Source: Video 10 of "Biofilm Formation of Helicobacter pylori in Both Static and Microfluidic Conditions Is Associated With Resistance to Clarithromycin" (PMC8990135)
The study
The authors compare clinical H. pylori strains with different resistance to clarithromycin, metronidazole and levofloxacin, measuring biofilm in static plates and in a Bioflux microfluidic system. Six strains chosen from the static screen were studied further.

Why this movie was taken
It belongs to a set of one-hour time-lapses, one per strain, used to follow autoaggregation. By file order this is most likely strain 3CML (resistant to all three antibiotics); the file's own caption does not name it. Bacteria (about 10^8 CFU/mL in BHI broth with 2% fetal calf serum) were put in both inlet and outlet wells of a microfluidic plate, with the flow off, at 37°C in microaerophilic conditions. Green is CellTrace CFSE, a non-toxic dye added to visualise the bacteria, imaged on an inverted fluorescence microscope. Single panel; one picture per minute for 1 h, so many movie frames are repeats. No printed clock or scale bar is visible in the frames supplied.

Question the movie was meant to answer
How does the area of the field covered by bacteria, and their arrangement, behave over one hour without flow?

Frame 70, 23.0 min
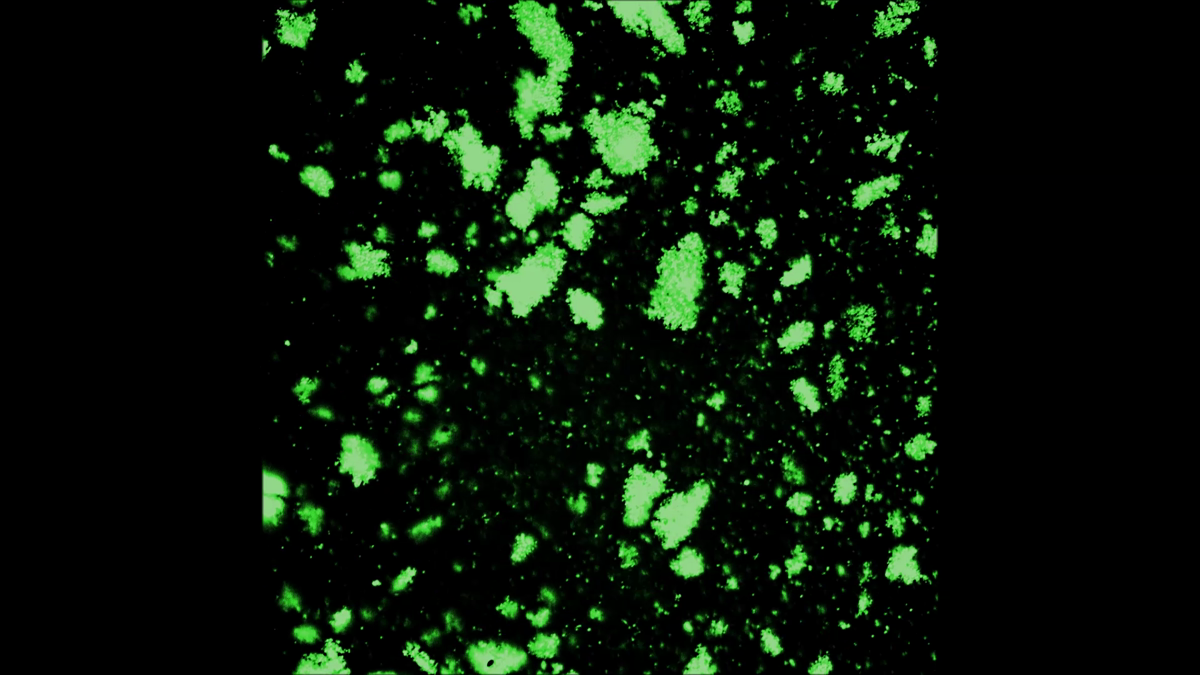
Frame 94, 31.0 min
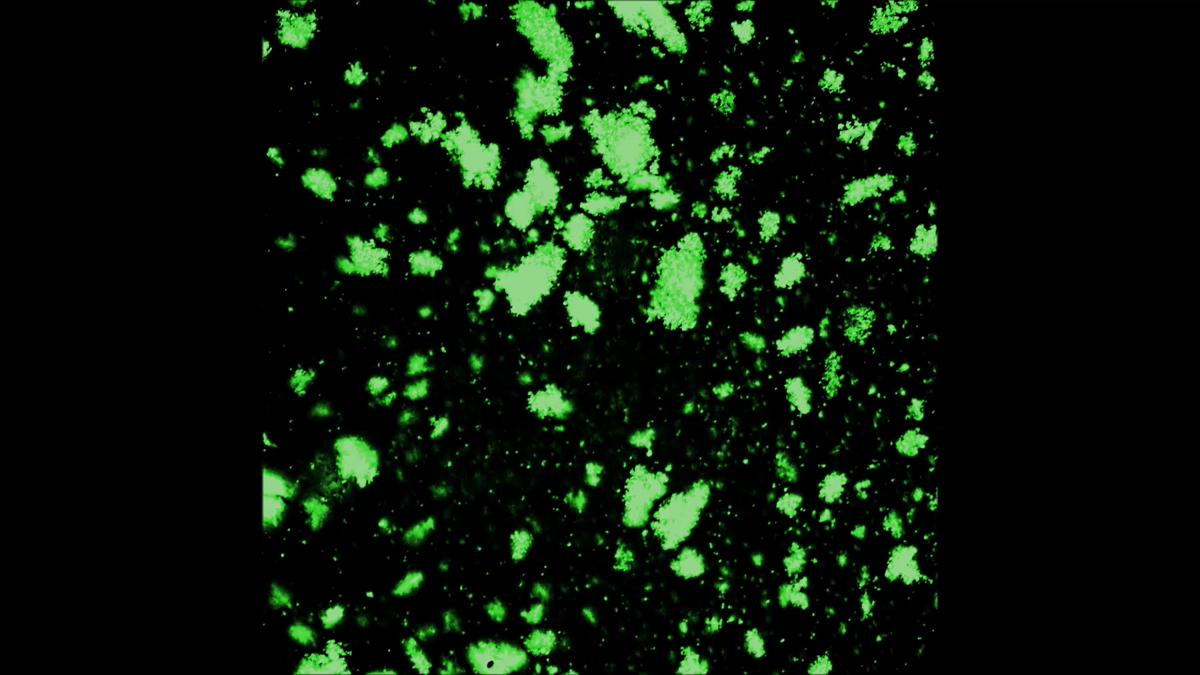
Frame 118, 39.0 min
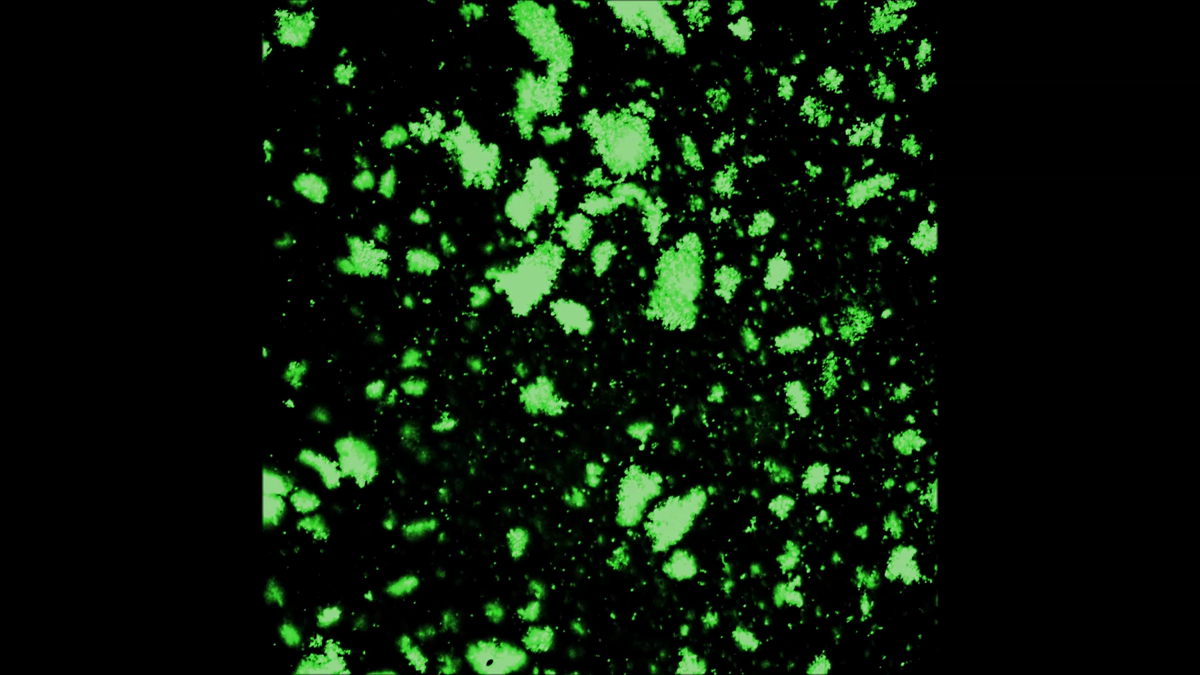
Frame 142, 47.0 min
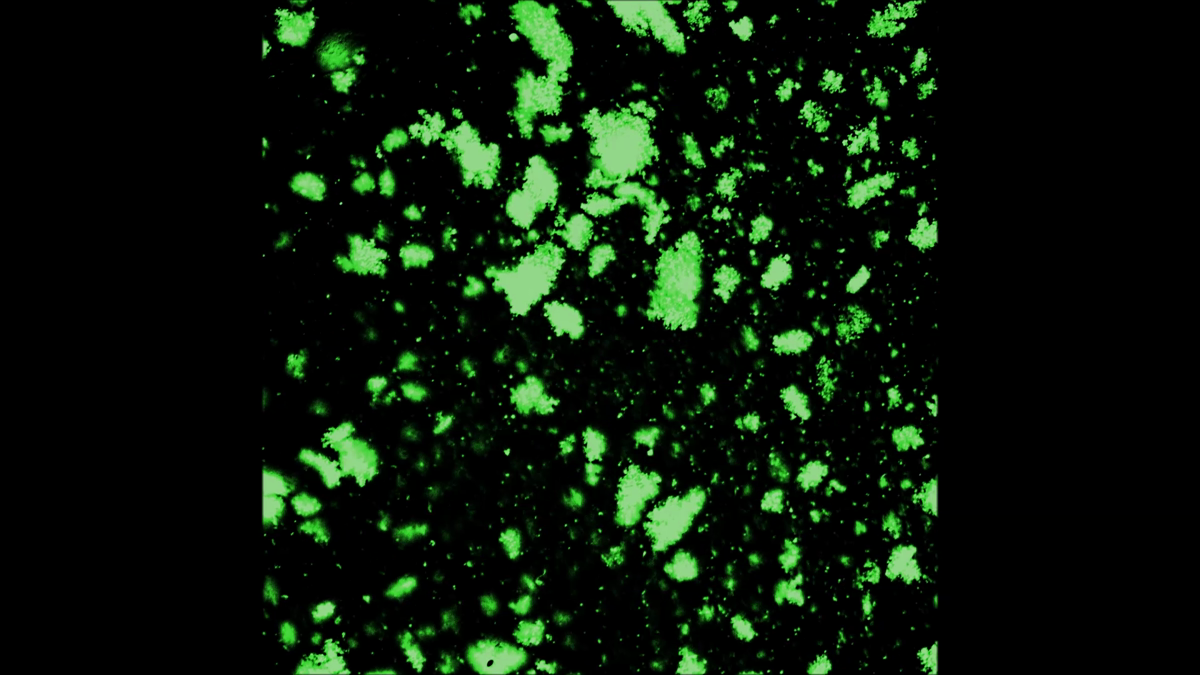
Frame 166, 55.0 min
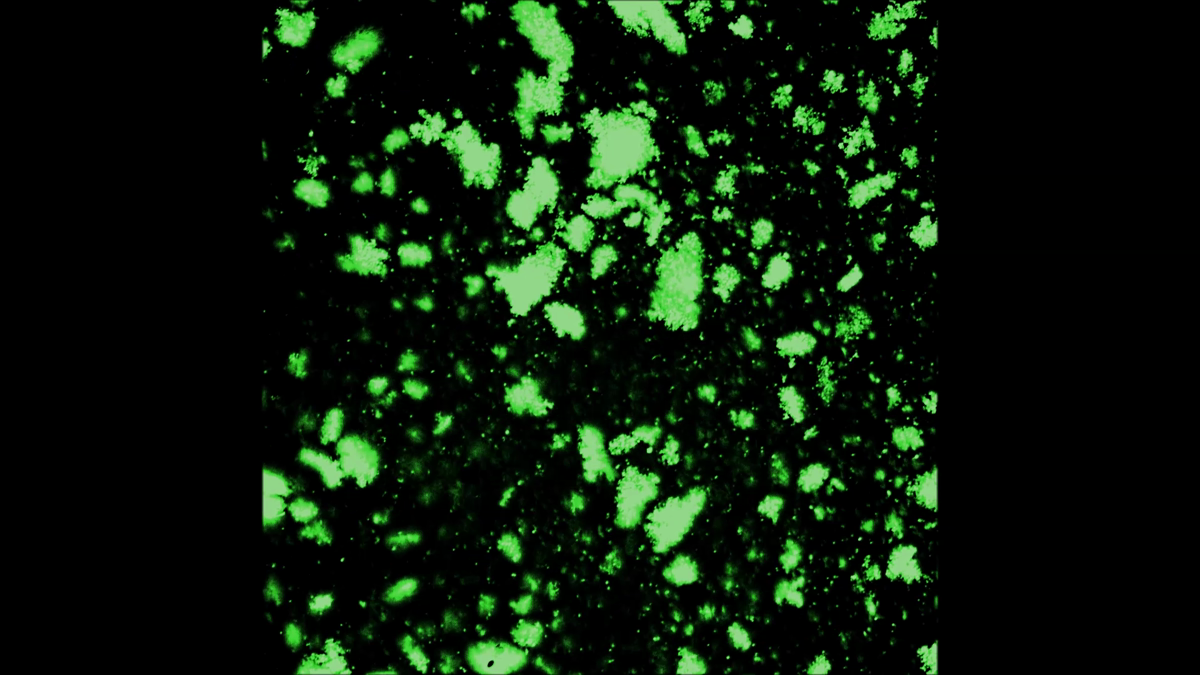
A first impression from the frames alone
Small clumps arrive sharp, then dim and blur within minutes, as if they sink through the focal plane or loosen after arrival. Frames: a crisp, bright small clump below the central-left aggregate at 23 min is dim and hazy by 24 to 25.7 min and stays faint. Another that appears crisp at 53 min is dimmer by 55 min and a diffuse patch by 60 min. Earlier, a small clump that is sharp at 0 min is faint and blurred from about 3 min and stays so for tens of minutes. Nearby large aggregates, some small clumps and specks stay sharp, so general bleaching or a field-wide focus change fits poorly. Inference: in this region the plane imaged may lie above the floor, so small clumps cross it and rest below it while thick aggregates still reach it. If so, sharpening is not proof of landing, sharp specks there may be suspended cells, and coverage undercounts small settled clumps. Alternatives are real loosening or dye loss from weakly bonded clumps.

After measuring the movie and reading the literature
Small clumps blur on one side, probably defocus
In the lower left of this one-hour film of Helicobacter pylori, 17 of 25 newly arrived small clumps turned soft within minutes against 8 of 34 in the upper right, probably because they end up slightly outside a tilted plane of focus, although no depth images exist to prove it.

The test that would settle the cause, a depth scan with the channel floor marked, cannot be run on these files. What can be tested is whether clumps blur, where, and whether they keep their light.

They do blur. Helicobacter pylori clumps rain onto the field, and all 3 of the first reader's examples soften within minutes. Among 90 tracked arrivals, 17 of 25 in the lower left lose over a quarter of their edge sharpness, against 8 of 34 in the upper right (p=0.0012); the other quarters lie between, 5 of 10 and 9 of 21. The loss comes in about five minutes and then levels off. Clumps that settled long before show the same diagonal, edges about twice as sharp at upper right as at lower left.

I think this is mainly optical. A tilted or offset focal plane explains why new and old clumps share one spatial pattern, and why signal and footprint ratios match between the quarters while sharpness does not. Eight of the 17 blurred lower-left clumps keep their light, widen and lose their bright core; none of the 8 blurred upper-right clumps does.

Several results go against a clean focus story. Recorded signal falls in 6 of 17 blurred lower-left clumps and in all 5 upper-left ones; two of the three named examples halve. Clipping of dark and bright pixels could do that, and so could cell loss. A visible passage from hazy to sharp to blurred occurs in only 2 of 25 lower-left arrivals. Counting grains does not separate loosening from defocus (p=0.23). Speck persistence differs top to bottom rather than along the diagonal. So sinking through a plane above the floor is about even odds, and the idea that sharp lower-left specks are suspended cells is only suggestive.

No other movie repeats it significantly. Video 6 leans the same way (p=0.065), Video 5 weakly, Video 8 not at all; Videos 7 and 9 cannot be tested. That suits a per-field alignment fault but does not prove one.

The worry about undercounted coverage is small here: lower-left arrivals keep 0.82 of their area at a low threshold, upper-right 0.89, and in the last pass the low-threshold footprint did not differ (0.99 vs 0.97). Threshold choice matters more: final coverage runs from 18.6% to 37.7%.

The source passages, Figures 5 and 6 and the supplement do not address focus. Settling of clumps and limits of single-plane area are known in general. This is a quality-control note on one movie.

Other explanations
1. Loosening, or cell or dye loss from weakly bonded clumps: about 12% as main cause of the regional difference, likely for some individual clumps. For: signal loss in 6 of 17 blurred lower-left, 5 of 5 upper-left, 7 of 8 upper-right clumps; the 0- and 23-min examples halve. Against: 8 of 17 lower-left keep signal while widening, and it does not by itself predict the sharpness gradient of old clumps.
2. Slow stage or focus drift: about 8% as main cause, plausible contributor. For: lower-left edge sharpness 56.9 -> 48.4, upper-right 82.7 -> 77.2 over the hour. Against: no trend with arrival time.
3. Compaction, rolling or reorientation after landing: about 5%, contributes to shape change. Against: does not explain the regional pattern.
4. Off-axis aberration or field curvature: about 5%. It would be another optical artefact. Diagonal rather than radial, and absent in Video 8.
5. Bleaching: under 1%; local, within 1-2 min, later arrivals equally bright.
6. Tracking error: one automatic trace (53 min) jumped to a large aggregate and was redone.

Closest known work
Nearest: PMC6605025 (passages opened), review of autoaggregation: clumps settle, and settling assays should formally be called sedimentation assays. Same: sedimentation contributes to apparent aggregation. Differs: turbidity in tubes; no focus effect in the passages read.
PMC10084751 (passages opened): epifluorescence area measurement ignores thickness and uses chosen focal areas. Same kind of limitation; differs: biofilms, no clumps tracked through time.
PMC11513322 (passages opened): same group's later coverage-based autoaggregation in 12-well plates, with z-stacks for biofilms; nothing on clumps leaving focus in the passages read.
PMC5943362 (abstract in search only): keeping focus in time-lapse is a general problem.
Left as new: only a measured regional focus bias in this one movie.

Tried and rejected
My earlier statement that lower-left clumps lose grain while loosening ones show it was by eye; the count does not support it (p=0.23) and it is withdrawn. Hazy-sharp-hazy as evidence is demoted: 2 of 25. Blur-matching: forward blur larger lower-left (2.5 vs 1.5 px, p=0.02), but forward exceeded backward blur in only 45% of lower-left clumps, so not used. Block registration for drift was noisy. Core-to-footprint ratios varied with time. A check returned no output and was replaced by a check. Six searches found no direct match.

